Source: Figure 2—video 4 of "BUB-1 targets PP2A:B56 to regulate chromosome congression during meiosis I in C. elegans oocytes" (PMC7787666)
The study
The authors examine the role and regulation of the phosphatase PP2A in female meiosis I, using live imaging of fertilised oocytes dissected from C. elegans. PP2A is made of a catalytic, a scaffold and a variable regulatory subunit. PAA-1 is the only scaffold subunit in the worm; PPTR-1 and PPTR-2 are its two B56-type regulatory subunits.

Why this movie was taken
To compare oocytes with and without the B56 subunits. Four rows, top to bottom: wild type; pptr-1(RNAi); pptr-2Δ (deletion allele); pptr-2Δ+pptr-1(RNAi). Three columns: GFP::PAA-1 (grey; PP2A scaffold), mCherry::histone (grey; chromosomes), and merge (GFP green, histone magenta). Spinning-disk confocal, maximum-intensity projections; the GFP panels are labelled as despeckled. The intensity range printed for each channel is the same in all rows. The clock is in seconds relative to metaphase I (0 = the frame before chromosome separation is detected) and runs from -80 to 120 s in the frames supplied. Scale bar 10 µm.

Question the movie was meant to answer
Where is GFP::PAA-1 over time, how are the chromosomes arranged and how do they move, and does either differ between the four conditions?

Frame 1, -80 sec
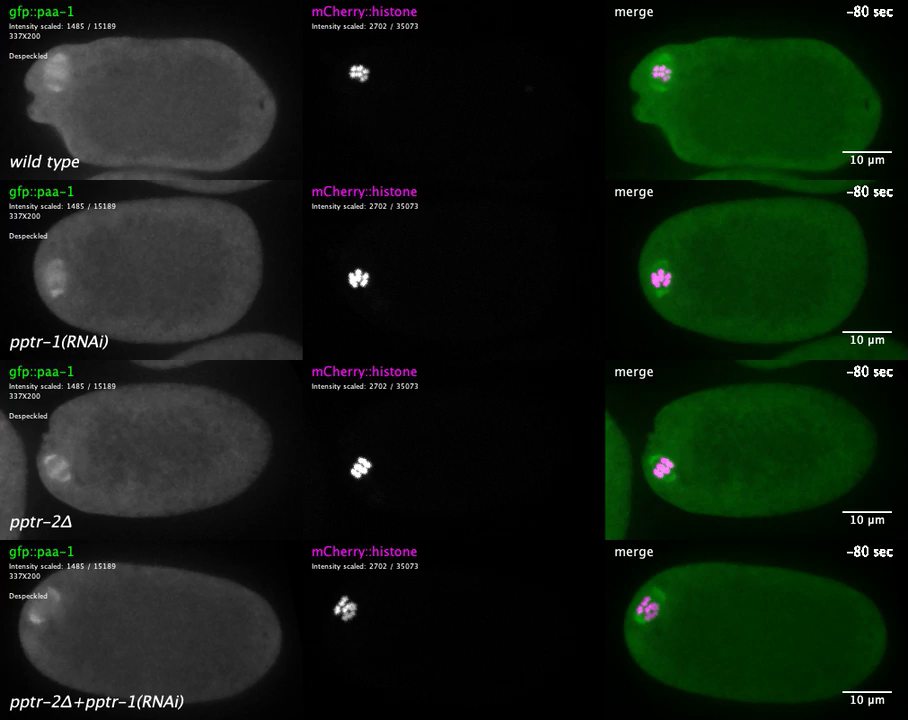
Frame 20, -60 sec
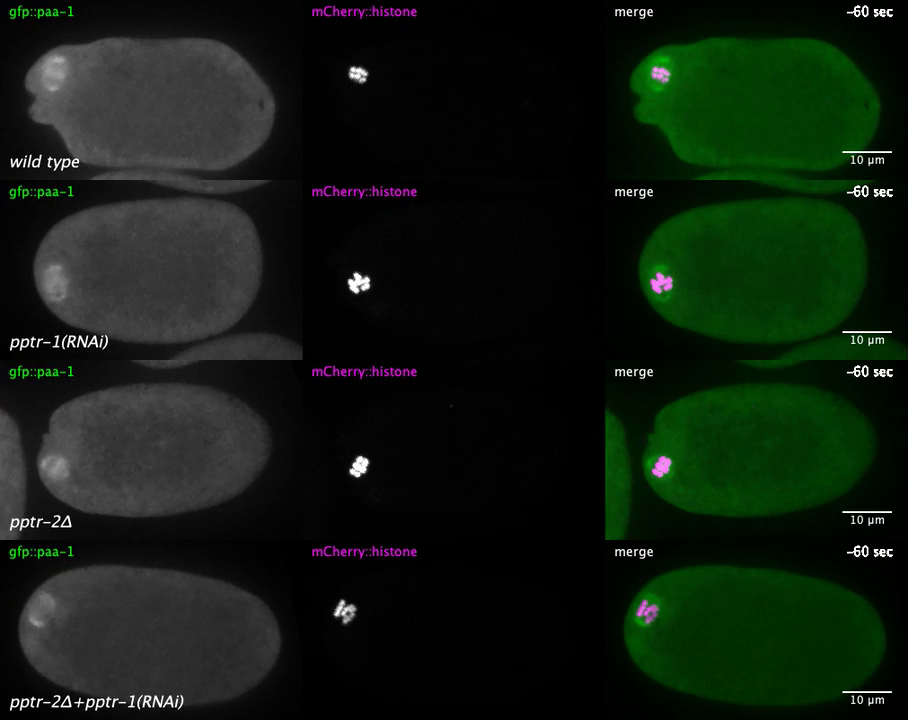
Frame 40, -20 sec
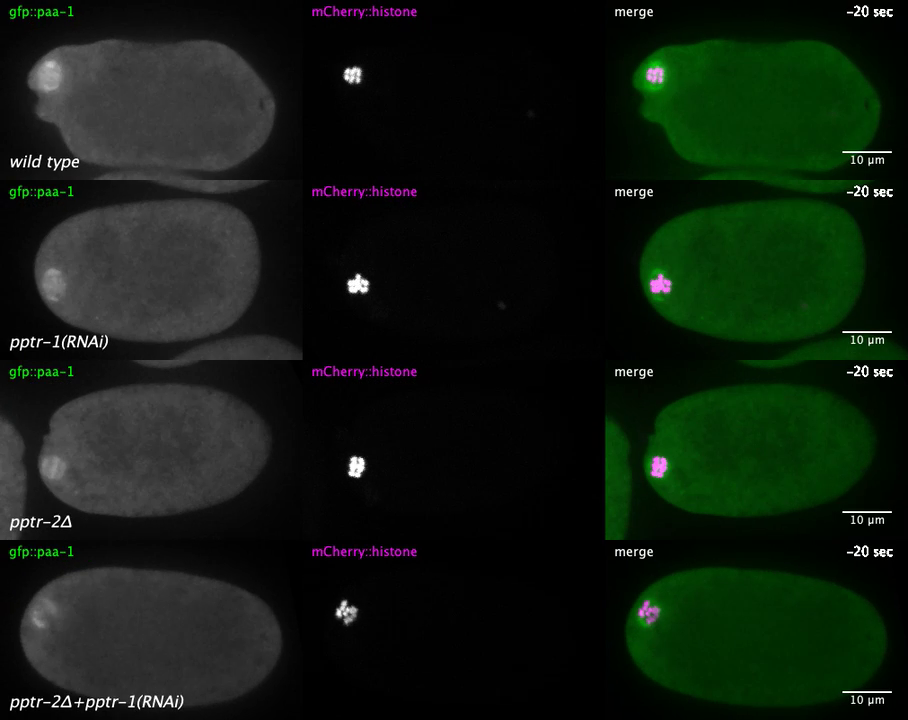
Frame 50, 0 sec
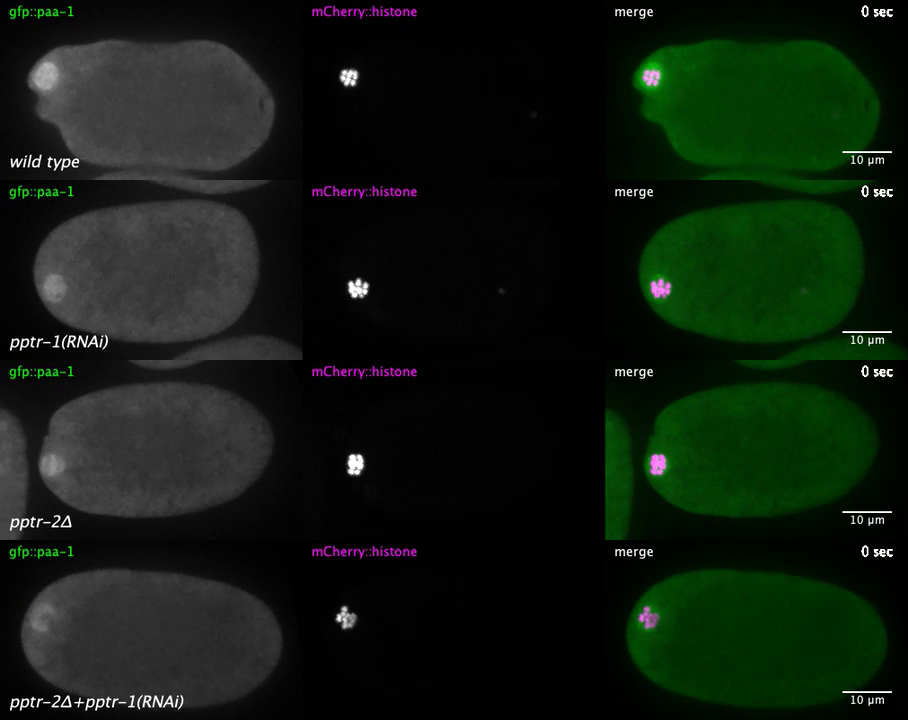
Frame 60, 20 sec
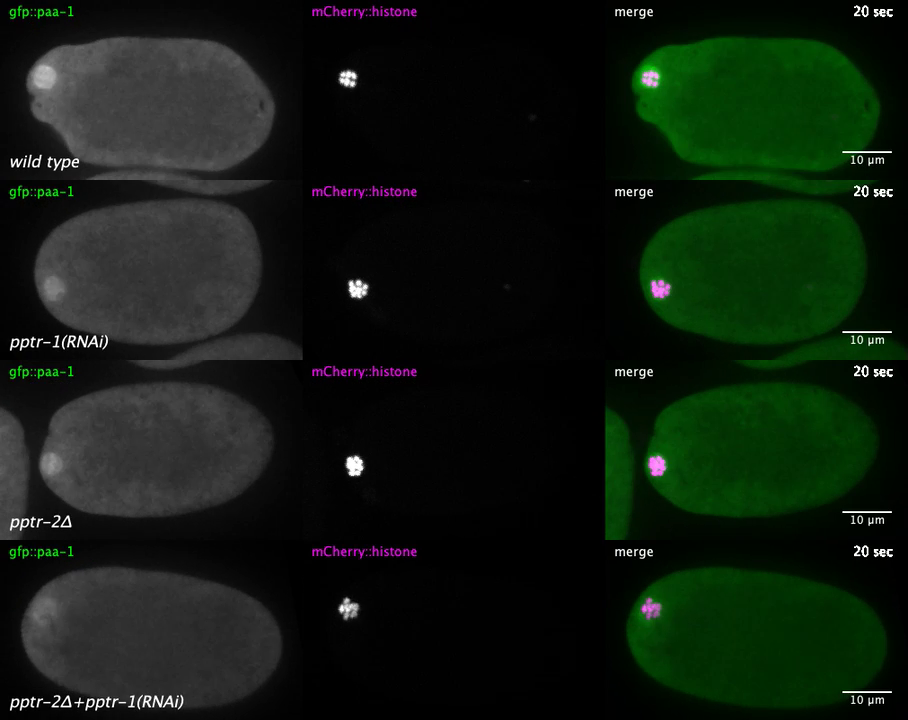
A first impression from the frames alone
A PAA-1 pool at the poles persists without B56, then fades as the spindle should be entering anaphase. Seen: PAA-1 caps the poles of the double-depleted spindle from -80 s, about as bright as in the single depletions according to the notes. The caps weaken around 0 s and end as a faint rim, while the chromosome region never gains signal. Known: PAA-1 serves every PP2A complex, so a non-B56 regulatory subunit could hold this pool. Inference: pole and chromosome PP2A are two separately targeted pools. The timed loss at the poles may be a regulated release linked to pole disassembly or shortening, and the chromosome pool is not filled from it. Residual PPTR-1 after RNAi remains possible.

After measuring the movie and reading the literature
Pole phosphatase without B56 is already published
In the one worm egg shown with both B56 subunits depleted, the phosphatase scaffold still sits at the two ends of the division spindle, then forms a ring around the chromosomes and fades; the authors already report the first part and picture the fading, and whether the fading is a controlled release was not tested.

Limits first. This is one double-depleted oocyte. pptr-1 is reduced by RNAi, not deleted, and no pole marker was imaged with PAA-1. The tests that would settle the reading (a PPTR-1 null, PAA-1 with ASPM-1 in one oocyte, z-stacks) cannot be run on these files.

PP2A needs a regulatory subunit to tell it where to go, and PAA-1 is the worm's only scaffold. If B56 placed all spindle PP2A, removing it should clear PAA-1 from the spindle. In 1 of 1 oocyte it does not. At -80 s two caps stand 2.36 times above cytoplasm, against 2.15 and 2.22 in the single depletions. On chromosomes, GFP over adjacent pixels is 0.97-1.01 up to metaphase, against 1.06-1.21 in the other three rows. Afterwards it ranges 0.97-1.08, within the floor of about 1.1 given by bub-1(RNAi), so a faint late gain is not excluded.

The caps fade while cytoplasm is constant. Near 0 s they draw in and form a ring; the two-ended component halves while summed signal falls only 16%. By 120 s about half is lost, slightly overstated because the egg edge cuts the measuring disc. Signal outside chromosomes also declines in 3 of 3 other rows, and more than in the double. The early change is therefore not special to losing B56 and fits the spindle shortening and rotating, with tilt contributing.

One BUB-1 double-mutant oocyte, which also lacks chromosomal PAA-1 before anaphase, repeats caps, ring and fade, and its chromosomes then separate in the image plane, so the ring is not just an end-on view. It also speaks against a single sequence: its summed signal drops 47% between -40 and -20 s. Redistribution before loss thus holds in 1 of 2 oocytes, and I lowered its probability.

Cause is untested. In another, wild-type oocyte ASPM-1 stays abundant through 120 s, leaving room for PAA-1 to leave before the pole scaffold, but that display is saturated and ASPM-1 spreads onto chromosomes.

The source paper already states that PP2A stays at poles after PPTR-1/2 depletion and that B56 is not necessary there. Figure 2D marks these caps and pictures the fade; Figures 4I,J and 7D,E show the pole pool in BUB-1 mutants, and the text notes PAA-1 surrounding the spindle. It reports RSA-1 and SUR-6 as not required for spindle assembly. I found no later paper naming the pole subunit. What remains is a small open question: what holds PAA-1 there, and does it leave before the pole does?

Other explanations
(a) Residual PPTR-1 holds the poles, about 0.1. For: RNAi may be incomplete; no protein level is shown in this oocyte. Against: chromosome enrichment, where PPTR-1 concentrates, is at background through 0 s, and PPTR-1 is not described at poles.
(b) Regulated release from poles that remain, about 0.2 for the late loss. For: in 1 wild-type oocyte GFP::ASPM-1 summed display signal rises 64828 (-20 s) to 101515 (60 s) and is 80275 at 120 s; the BUB-1 double mutant loses about half its signal before segregation. Against: different oocyte and genotype, saturated ASPM-1 display, ASPM-1 spreads onto chromosomes; microtubules thin at poles in anaphase.
(c) Tilt or end-on view, contributes, about 0.3. For: the histone pattern rotates and the angular component fluctuates. Against as sole cause: in the BUB-1 double mutant the ring at 0 s is followed by separation in the image plane, and summed signal falls.
(d) Bleaching or scaling: rejected.
(e) General enrichment in the spindle area with exclusion from chromosomes: plausible for the late ring, does not explain two discrete caps at -80 s; about 0.1 for the caps.

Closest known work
PMC7787666 (source, opened) is nearest: same movie, same conclusion that poles keep PAA-1 without B56. What is left is only the measured timing of cap, ring and loss in one oocyte. PMC10156168 (opened, passages): PLK-1 in the same oocytes has pole and chromosome pools and moves to chromosomes and central spindle in anaphase; a different enzyme, no PAA-1 result. PMC7328010, PMC8963883, PMC9757581 (abstracts only): oocyte pole assembly and stability. PMC12357305, PMC7072534 (abstracts only): PP2A-B56 reviews. My searches found no paper naming the subunit that holds PAA-1 at worm meiotic poles.

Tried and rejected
Bleaching and scaling. A fade specific to the double (3 of 3 other rows also decline). Abrupt total loss at 0 s in the double (16% only). 'Redistribution first, loss later' as a general rule: not upheld in the BUB-1 double mutant. Chromosome enrichment flat throughout: sampled at five times it looked so, but all 11 times give 0.97-1.08. ASPM-1 relative to cytoplasm: unusable, displayed background is zero. Angular analysis in wild type and singles: uninformative because chromosomal signal fills the centre. Enrichment measure is weak when PAA-1 is between separating chromosomes: it fell to 0.94 in a wild-type row of Fig 4 video 3, and bub-1(RNAi), where the paper sees none, gave 1.05-1.12, so about 1.1 is its floor. First script crashed.

